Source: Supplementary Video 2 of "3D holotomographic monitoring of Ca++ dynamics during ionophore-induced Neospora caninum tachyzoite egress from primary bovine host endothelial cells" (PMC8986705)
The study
The authors infect primary bovine umbilical vein endothelial cells with tachyzoites of the parasite Neospora caninum (strain NC-1). They combine live 3D holotomographic microscopy with calcium imaging to study the role of calcium influx at different stages of parasite maturation (24 and 42 h post-infection). Tachyzoites multiply inside host cells in groups called meronts, which can form rosettes within a parasitophorous vacuole.

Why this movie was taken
It shows infected cells at 42 h post-infection, treated with the calcium ionophore A23187 (15 µM). Left: refractive index image, label-free, grey. Right: the same field, fluorescence of the calcium dye fluo-4 AM in a "fire" pseudo-colour scale (blue low, red to yellow higher). 60× magnification; one frame every 6 s; printed clock 00:00 to 20:00 (min:s). The exact moment of ionophore addition relative to 00:00 is not stated. No scale bar is visible in the frames supplied.

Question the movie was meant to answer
After ionophore treatment, does the calcium signal change, where and when, and how do the parasites and host cells behave over the same period?

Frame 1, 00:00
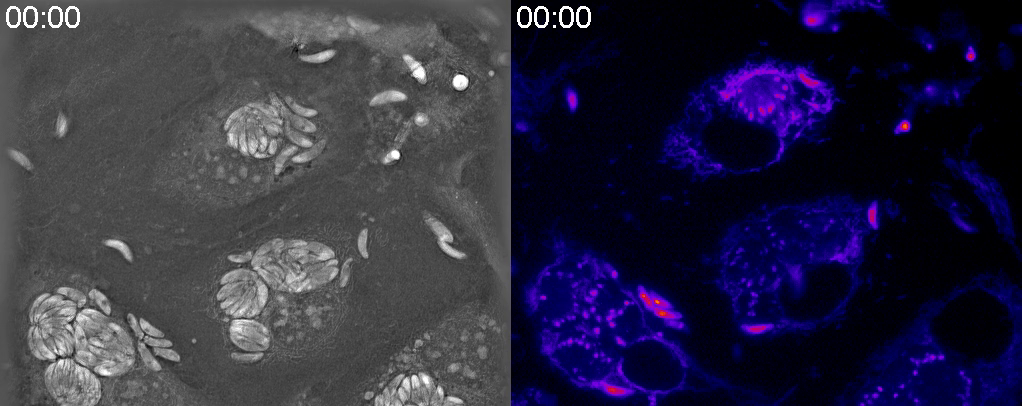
The system is a layer of endothelial cells occupied by *Neospora caninum*. Each tachyzoite invades, settles in a parasitophorous vacuole and divides by budding, and its progeny eventually egress and lyse the host cell. In related apicomplexans, a rise in parasite cytosolic calcium triggers microneme secretion, gliding motility and egress. A23187 carries calcium across membranes, bypassing normal signalling, so it tests whether calcium alone can push these mature meronts to leave.

At 00:00 the meronts are intact: dense, crescent-shaped tachyzoites pack into rounded groups, some fanned as rosettes, pressed against host nuclei. Several hosts hold more than one group, and elongated tachyzoites also lie beside the groups or apart from them, so some have probably egressed already or never invaded.

Fluo-4 is low overall but uneven. Host nuclei are dark, while a perinuclear network is labelled, suggesting that dye has entered organelles such as ER or mitochondria. Grouped tachyzoites show small discrete spots, probably organelles, over a dim background. Some single tachyzoites are much brighter and others nearly dark, which could reflect calcium, dye loading or focal plane. Without knowing when the ionophore was added, this is a starting state, not a proven resting baseline.

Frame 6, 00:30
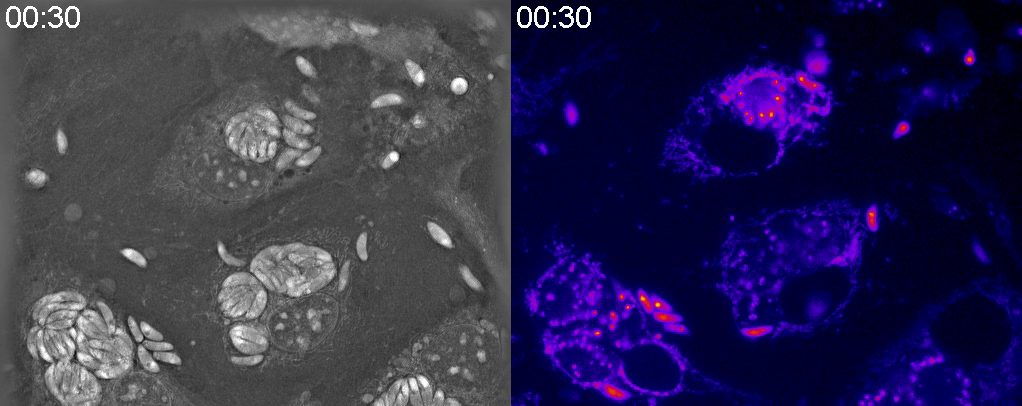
Calcium reporting is rising in the parasites, and lone tachyzoites are moving, but no meront has released its progeny. In the upper rosette and the lower-left groups, fluo-4 spots inside tachyzoites brighten progressively over the 30 s, as do several crescent-shaped tachyzoites beside the host cells. This fits ionophore-driven calcium entry or release from stores. The spots probably mark dye-loaded organelles, so they need not represent cytosolic calcium. The response is uneven: the middle cell's groups change little, and one lone tachyzoite dims, perhaps by leaving focus. A faint field-wide rise could be host cytosolic calcium or background.

Lone tachyzoites travel or reorient in different directions while neighbours stay put, and two overlapping ones separate. This suggests active gliding, powered in apicomplexans by actin–myosin, rather than drift. Because they move from the first seconds, ionophore need not have started it. The meronts and host nuclei look more sharply outlined, which may be slight rounding or a focal shift.

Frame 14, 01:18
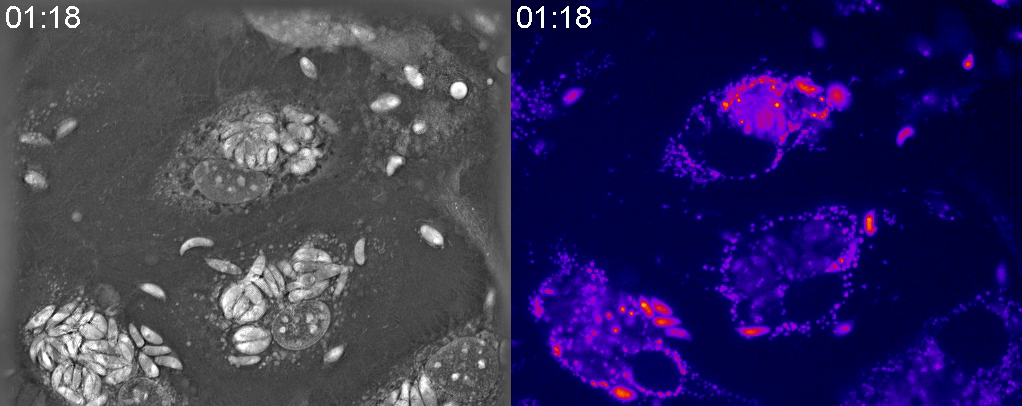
The meronts are loosening, the host cells are being injured, and the first tachyzoites are already leaving. The middle cell leads. A slender tachyzoite on its shoulder tips outward at 00:30 and lies clear of the cell by 00:42. Its largest group loses its smooth outline by 00:36 and its tachyzoites splay apart by 00:48, which suggests the vacuole membrane has failed or the parasites have begun moving. Between 01:00 and 01:18 a second tachyzoite slides out along the same flank. One also pushes from the lower-left meront at 00:48 and is out of sight by 01:12, though it may have left focus. The upper rosette loosens too, yet most tachyzoites stay clustered.

In the middle host, the fluo-4-labelled network breaks into beads by 00:48. These are probably fragmenting, swollen mitochondria, although ER can also vesiculate under calcium overload. Its nucleus sharpens as vesicles appear around it. The upper host follows at about 01:06 with dark cytoplasmic vacuoles, and a pale, smooth sphere swells from the lower-left host's margin to nearly a tachyzoite length across, probably a membrane bleb. The earlier focal-shift explanation now looks weaker than host injury.

Within the upper rosette, diffuse fluo-4 rises while some spots fade, consistent with calcium spreading into the cytosol, or with parasites shifting focus. The middle group loosens while its signal stays low, so brightness does not predict which meront opens first.

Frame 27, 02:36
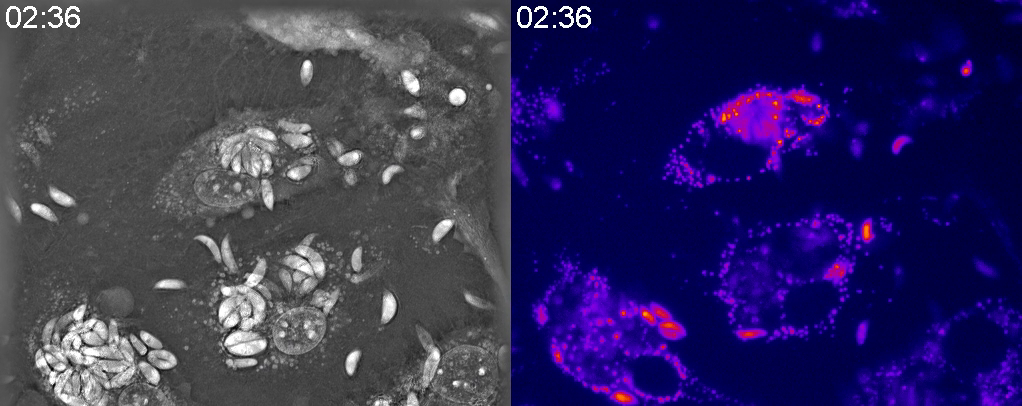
Egress continues one tachyzoite at a time rather than in a burst, and now involves the upper host. One pushes out beside its nucleus between 01:42 and 01:54, then stalls. From 02:18 another slides off the small cluster beside the rosette and lies clear of it by 02:36, with a second crossing behind it. The middle host's right-hand group thins and opens, and a tachyzoite projects from the lower-right group. The lower-left meront stays packed, apart from one parasite protruding at its margin.

The fluo-4-bright tachyzoite at the upper host's edge is a passer-by rather than an emerging one: it was free from the start and has travelled in from about three body lengths away. Between 01:48 and 01:54 its total fluo-4 falls about fourfold and stays low, while refractive index still shows it intact and changing position. Defocus alone would spread the signal rather than remove it, so dye escaping through a suddenly leaky membrane is likelier, with rapid calcium removal possible. Elsewhere fluo-4 has largely levelled off while movement continues, so exit probably depends on motility and barrier breakdown after the calcium rise. Several of the brightest tachyzoites barely move and many roaming ones are dim, yet this one moved while bright; signal level does not mark active movement either way.

The upper host's dark vacuoles fade and its cytoplasm smooths, suggesting that they were transient swelling or that cytosol is leaking, though its nucleus remains.

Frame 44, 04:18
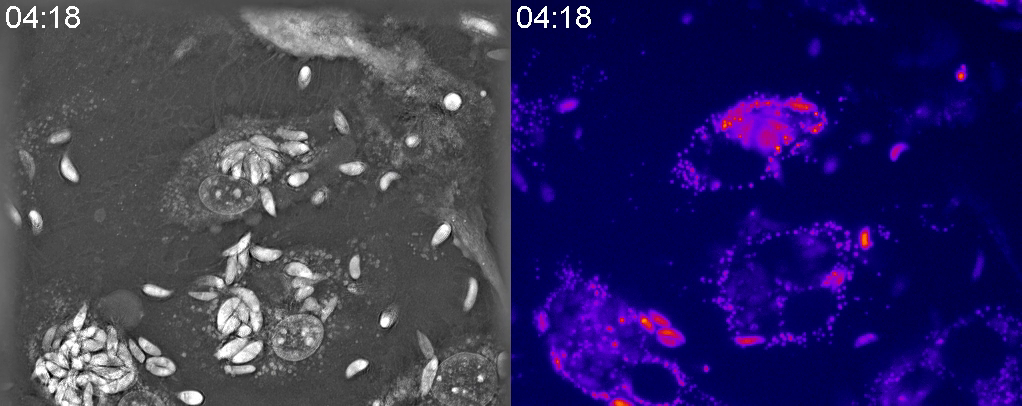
Egress is now concentrated in the middle host, while the upper rosette has stalled. The middle host's right-hand group opens stepwise: a tachyzoite at its upper edge slides outward from about 03:12, stretches clear by 03:42, and by 04:00 lies among others gathering between the two groups. Only a few remain in the original fan. Such lengthwise travel fits gliding better than passive spilling, but the parasites have moved only about a body length or two and remain near the host.

The upper rosette barely rearranges, and its protruding tachyzoite stays put beside the nucleus. Its diffuse fluo-4 holds a plateau, creeping up only at the rosette's base, while its brightest spots begin to fade; this suggests calcium or dye is spreading out of compartments rather than a second wave of entry. The tachyzoites leaving the middle host remain dim, which strengthens the separation between high signal and exit, though unequal dye loading remains possible.

The middle host keeps its nucleus and ring of labelled beads, so it is injured but has not disintegrated. The lower-left meront remains crowded, while the bleb on its host has swollen to about one and a half tachyzoite lengths and grown paler, as expected if water enters and dilutes its contents.

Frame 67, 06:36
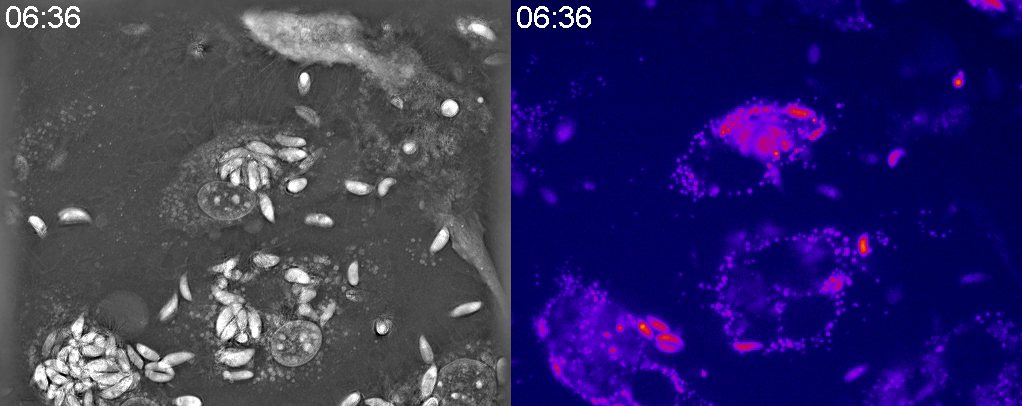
The middle host keeps releasing tachyzoites, now mainly from its left-hand group. One slides off that group's flank at about 04:42, and by 05:06 lies beside an already free tachyzoite. Another stretches from the group's base at 05:06 and is gone by 05:24, when a tachyzoite appears beside the lower-left meront, probably the same one. Exit then slows: the remaining parasites barely rearrange after 05:24, and the two free ones stay nearby, mostly swivelling.

Lone tachyzoites at the field's edges sweep round in small arcs, turning repeatedly while staying local. This resembles the circular gliding of *Toxoplasma* and strengthens the case for active motility. Much of that movement is therefore turning on the spot rather than travel to a new host.

In the stalled upper rosette, fluo-4 spots fade into a still-high diffuse signal, consistent with dye or calcium leaving compartments, although bleaching or focus could contribute. The bright pair beside the lower-left meront stays still. The middle host's nucleus and labelled beads persist, so shedding parasites has not yet dismantled the cell.

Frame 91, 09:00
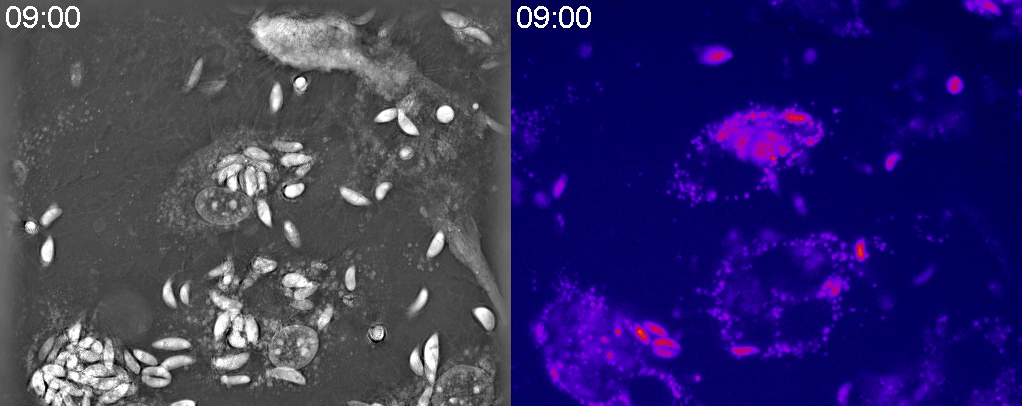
Egress has slowed to a trickle from the middle host, while free tachyzoites keep turning and gathering. Between 07:24 and 07:36 a tachyzoite slides about a body length outward from the base of that host's left-hand group, tips almost upright, and by 08:24 settles beside the lower-left meront. From 07:42 another stretches from the same base, and by 08:06 it lies beneath the nucleus. These two leave in opposite directions within half a minute, so exit does not follow a single opening. The upper rosette and lower-left meront remain packed, so six or more minutes of raised fluo-4 signal has not emptied them.

The free parasite below the upper rosette rotates through more than a half-turn with little net travel, suggesting motility with poor sustained attachment. By 08:12 two tachyzoites settle end to end at a sharp angle beside host remnants; they may be adhering there, but no invasion is visible.

A fluo-4-bright tachyzoite comes into view near the upper host cell by 08:12 and keeps reorienting, a second sign that high signal and motility can coexist.

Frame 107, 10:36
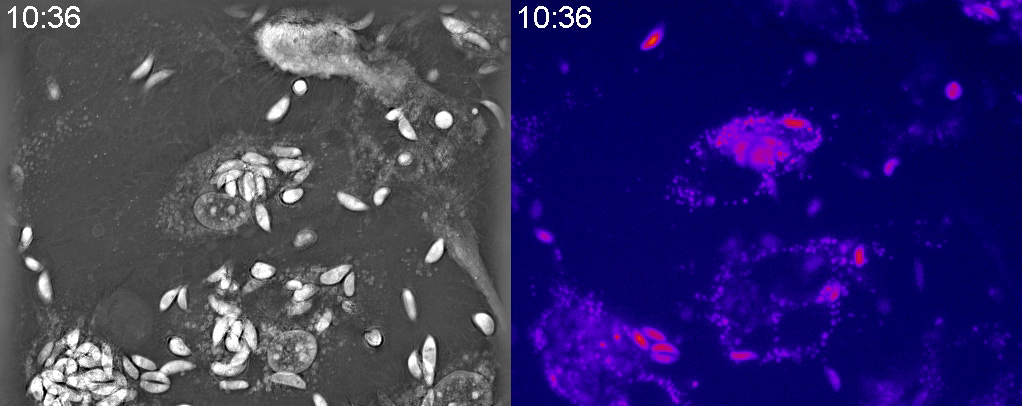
Egress has nearly run down: the middle host visibly releases perhaps one more parasite, while the upper rosette and lower-left meront stay packed. A tachyzoite in the middle host's right-hand group elongates outward at 09:48, and by 10:06 one lies at the cell's outer edge beside an earlier free parasite. The fluo-4-labelled beads and nucleus persist, so this host is still only partly dismantled.

The fluo-4-bright tachyzoite near the upper host moves about two body lengths away while turning repeatedly, with a dim companion keeping pace. Both are often out of focus and travel far more slowly than *Toxoplasma* typically glides, so they are probably drifting above the cells while flexing or twirling. Its brighter signal by 10:36 could be better focus rather than more calcium.

The parasites above and below the rosette also pivot almost in place. My comparison with circular gliding was therefore too strong; these tachyzoites move actively but may lack productive attachment. One of the pair beside the host remnants now presents a shorter profile, perhaps tilting, so stable adhesion looks doubtful.

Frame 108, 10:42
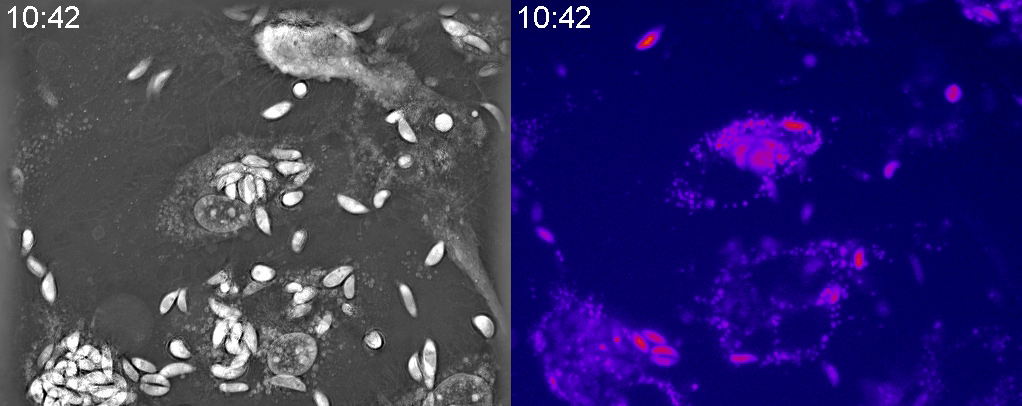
No further egress is visible over these six seconds: the upper rosette, the middle host's remaining tachyzoites and the lower-left meront all keep their arrangement, and the middle host's nucleus and labelled beads persist. Fluo-4 does not change clearly in either parasites or hosts.

Only free parasites move. The tachyzoite between the upper rosette and the middle host swings through roughly 50° with almost no travel, and its outline sharpens, so it is probably tilting as well as turning. The one above the rosette swings to a flatter angle in place. This fits active pivoting, perhaps with one end loosely attached, although a loose cell could also tumble in the fluid.

The fluo-4-bright tachyzoite edges away from its dim companion, so they are not firmly joined. Both are similarly resolved by refractive index, so focus alone is unlikely to explain their contrast in brightness; differing calcium or dye loading is more plausible.

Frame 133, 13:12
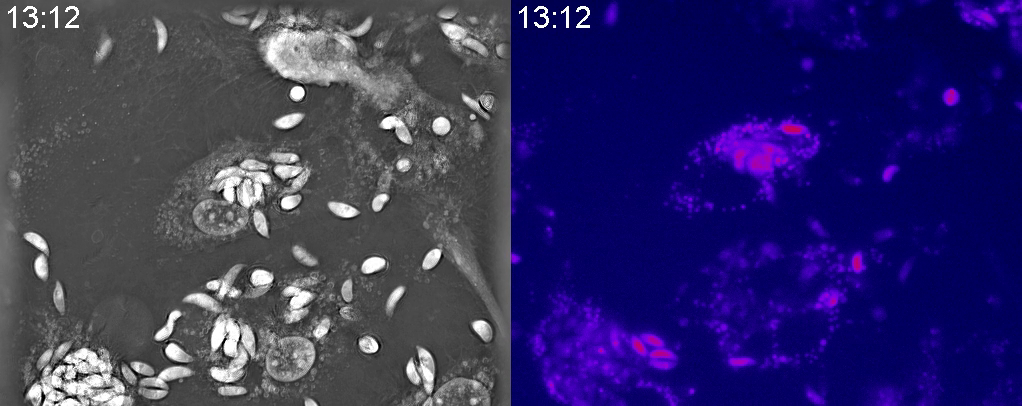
Egress resumes, so my earlier "nearly run down" was premature. At the outer edge of the middle host's right-hand group, one tachyzoite swings over and extends from about 11:06. It then slips away from its neighbour by 12:24, about a body length in under 30 s, which suggests a brief propulsive slide after slow reorientation. From 12:48 another stretches from the left-hand group, and a curved parasite lies outside it by 13:12. The parasite that had rested beneath the nucleus slides off between 12:48 and 13:00. The lower-left meront releases the tachyzoite that had protruded from its margin for ten minutes: it pulls out from 12:42 and is clear by 13:00. Such sudden departures after long rests suggest intermittent motor activity. The upper rosette stays locked in place despite its sustained fluo-4 signal.

The fluo-4-bright free tachyzoite keeps turning while bright, then loses about three-quarters of its total signal in the six seconds from 12:48 to 12:54 and stays dim. It is still well outlined by refractive index afterwards, so defocus is a poor explanation; this repeats the abrupt loss near the upper host at 01:54 and again suggests sudden dye leakage, or rapid calcium removal. Two free parasites between the middle host and the lower-left meront shorten and join end to end by 12:00, ending their swivelling. The middle host's beads fade, perhaps through leakage or bleaching, but its nucleus persists.

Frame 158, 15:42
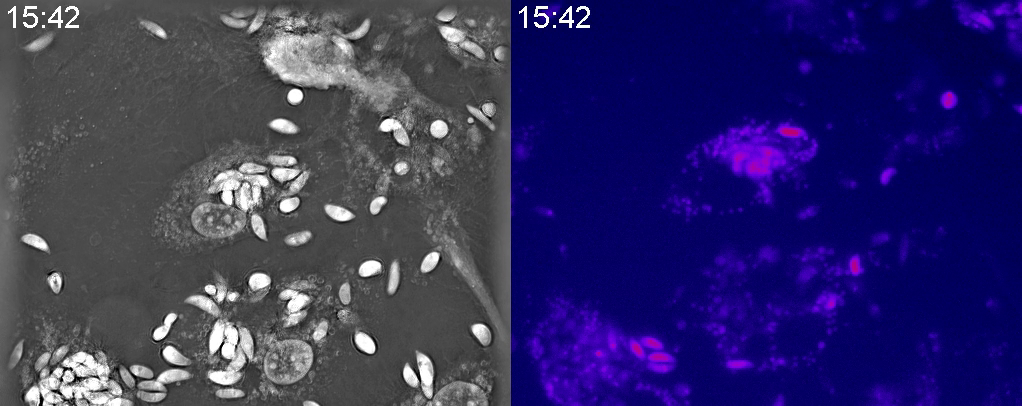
No new tachyzoite clearly leaves a host in this interval, and the activity is mainly twirling by parasites already free. At the middle host's left-hand group, the curved tachyzoite that came out earlier stays where it stopped, in contact with the group. An upright neighbour waves its free end and grows fainter after about 14:06 while its base stays put, so it has probably tilted out of focus rather than left. A third curls round a brighter neighbour and also blurs. These parasites are out of the vacuole but still anchored near it. The upper rosette and lower-left meront keep their packing, and both host nuclei persist.

The free parasite below the rosette stands nearly end-on at 14:00, then lies down and swings again without leaving its spot. This resembles the upright twirling of *Toxoplasma*, although loose tumbling remains possible. At the left edge, the tachyzoite just shed by the lower-left meront reaches an end-to-end pair by 13:30 and tips up beside it; one member of the pair then separates and moves away.

The formerly fluo-4-bright tachyzoite drifts farther from its companion and stays dim while well resolved at 14:00, so its abrupt loss of signal has not reversed. The pair beside host remnants has held its place, so my doubt about stable adhesion was probably too strong.

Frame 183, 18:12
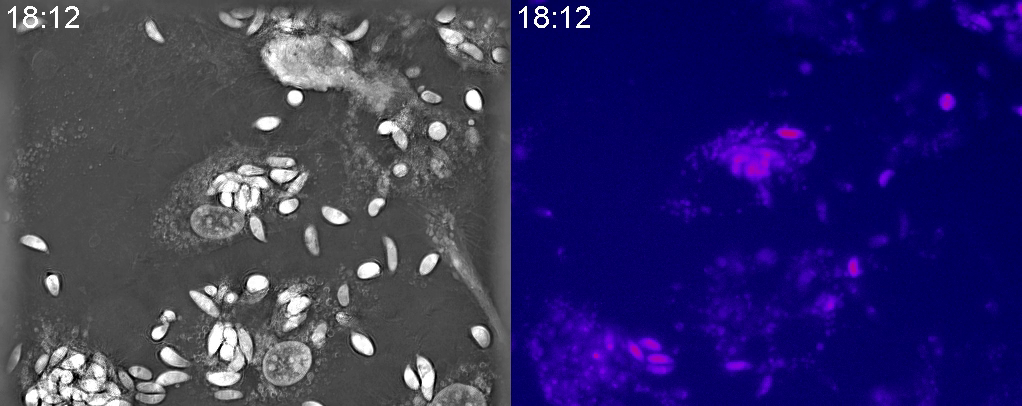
No clear egress occurs in this interval: the upper rosette, the middle host's groups and the lower-left meront keep their packing, and one tachyzoite on the flank of the middle host's left-hand group only swings in place. Host nuclei persist.

The free parasites stay active. The one below the upper rosette keeps reversing its tilt, and the one above turns slowly through a large angle; both shift by less than a body length. Translocation is brief and rare. Near the right edge, a slender tachyzoite reorients beside a rounder one, then from 17:00 to 17:24 slides out roughly a body length, and by 18:12 lies near host remnants. That slow turn and quick slide suggests intermittent motor traction, although contact with its neighbour, which also shifts, could have helped.

Fluo-4 dims slightly in the host beads and several parasites while the upper rosette remains comparatively bright. This gradual, shared decline fits dye leakage or bleaching better than coordinated calcium removal. The pair beside host remnants still holds, further supporting stable adhesion, without visible invasion.

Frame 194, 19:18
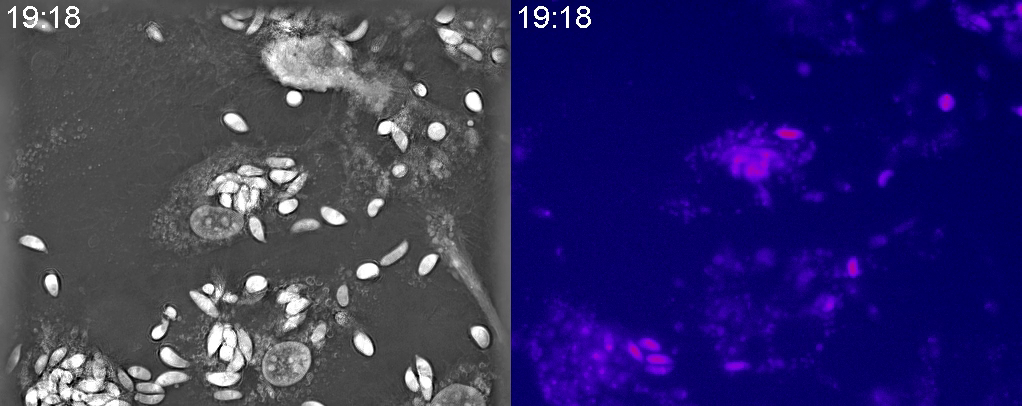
Egress remains stalled: the upper rosette, the middle host's groups and the lower-left meront keep their packing, and both host nuclei persist. Activity is confined to tachyzoites that are already free. The one above the rosette, which until now mostly turned in place, shifts more than a body length, fastest from about 18:48 to 19:06, while its tilt reverses repeatedly. This swinging travel looks more like intermittent, slipping traction than steady gliding, though drift of a loose parasite could contribute.

Below the rosette, another swings through roughly a right angle with little displacement, and a slender neighbour nearer the host remnants rocks back and forth. Near the upper-right remnants, a tachyzoite lying flat until 18:54 becomes compact and rounded by 19:06, probably standing on one end, so its contact there was not a stable landing.

Fluo-4 stays nearly level, with the rosette still comparatively bright and these roaming parasites dim or barely detectable. Sustained signal therefore still fails to predict exit or movement.

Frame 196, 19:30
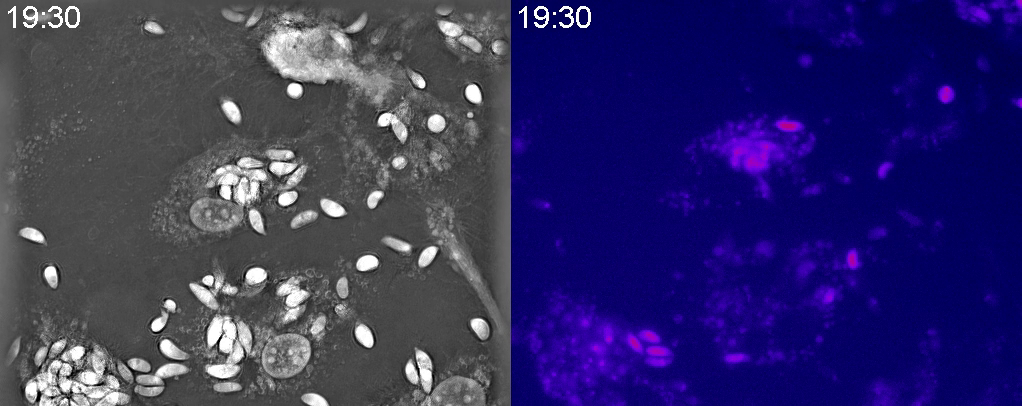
Egress shows no progress over these 12 s: the upper rosette, the middle host's groups and the lower-left meront keep their packing, and host nuclei persist. The whole field shifts together, so only movement relative to the nuclei counts as parasite behaviour.

Free tachyzoites are still pivoting. The slender one near the host remnants swings through about 60°, most of it in the first 6 s. Its two ends sweep similar distances in opposite directions while its middle barely moves, so for this parasite my suggestion of one-end tethering fits poorly. A mid-body contact, rotation without traction or loose tumbling fits better. The tachyzoite above the rosette also turns, by roughly 20°, with little travel.

Near the upper-right remnants, the compact tachyzoite lengthens again by 19:30, supporting the idea that it had tipped upright rather than changed shape.

Fluo-4 stays essentially level, and the pivoting slender parasite remains dim, so no detectable calcium rise accompanies its turn.

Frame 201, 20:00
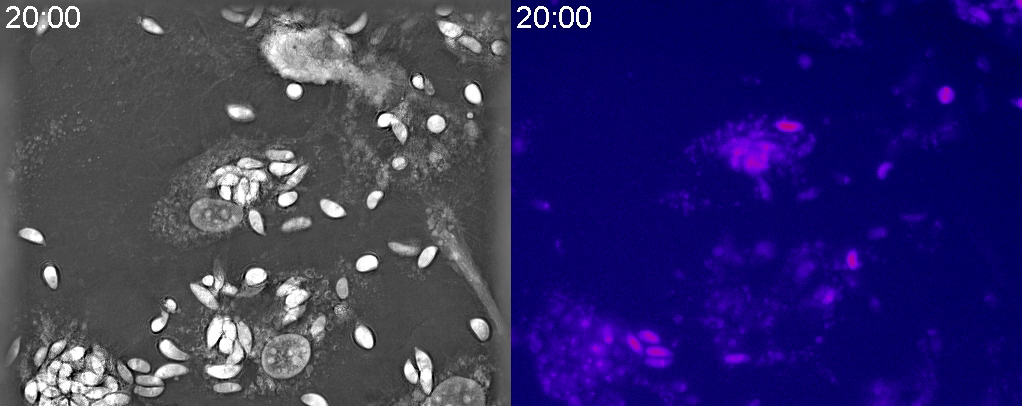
Egress ends the movie incomplete: the upper rosette, the middle host's remaining tachyzoites and the lower-left meront stay packed, and host nuclei persist.

Only free tachyzoites move. The one near the upper-right remnants becomes compact by 19:42, lies long and slender at 19:54, and is compact again at 20:00, staying beside a dimmer body. Repeated tipping in one place strengthens the upright-twirling reading over passive settling. The tachyzoite above the rosette rocks, then swings nearly flat between 19:48 and 19:54 with little travel. The one below it and the slender one near the host remnants reverse their tilt; at 6 s per frame, fast turns could be missed, so true rocking and rotation cannot be separated.

Fluo-4 stays level, so these turns need no detectable calcium rise. Overall, the early parasite signal rise preceded loosening and piecemeal exit, but calcium alone was not sufficient to empty every meront within 20 min. Without an untreated comparison, the ionophore's share of the motility remains unknown.

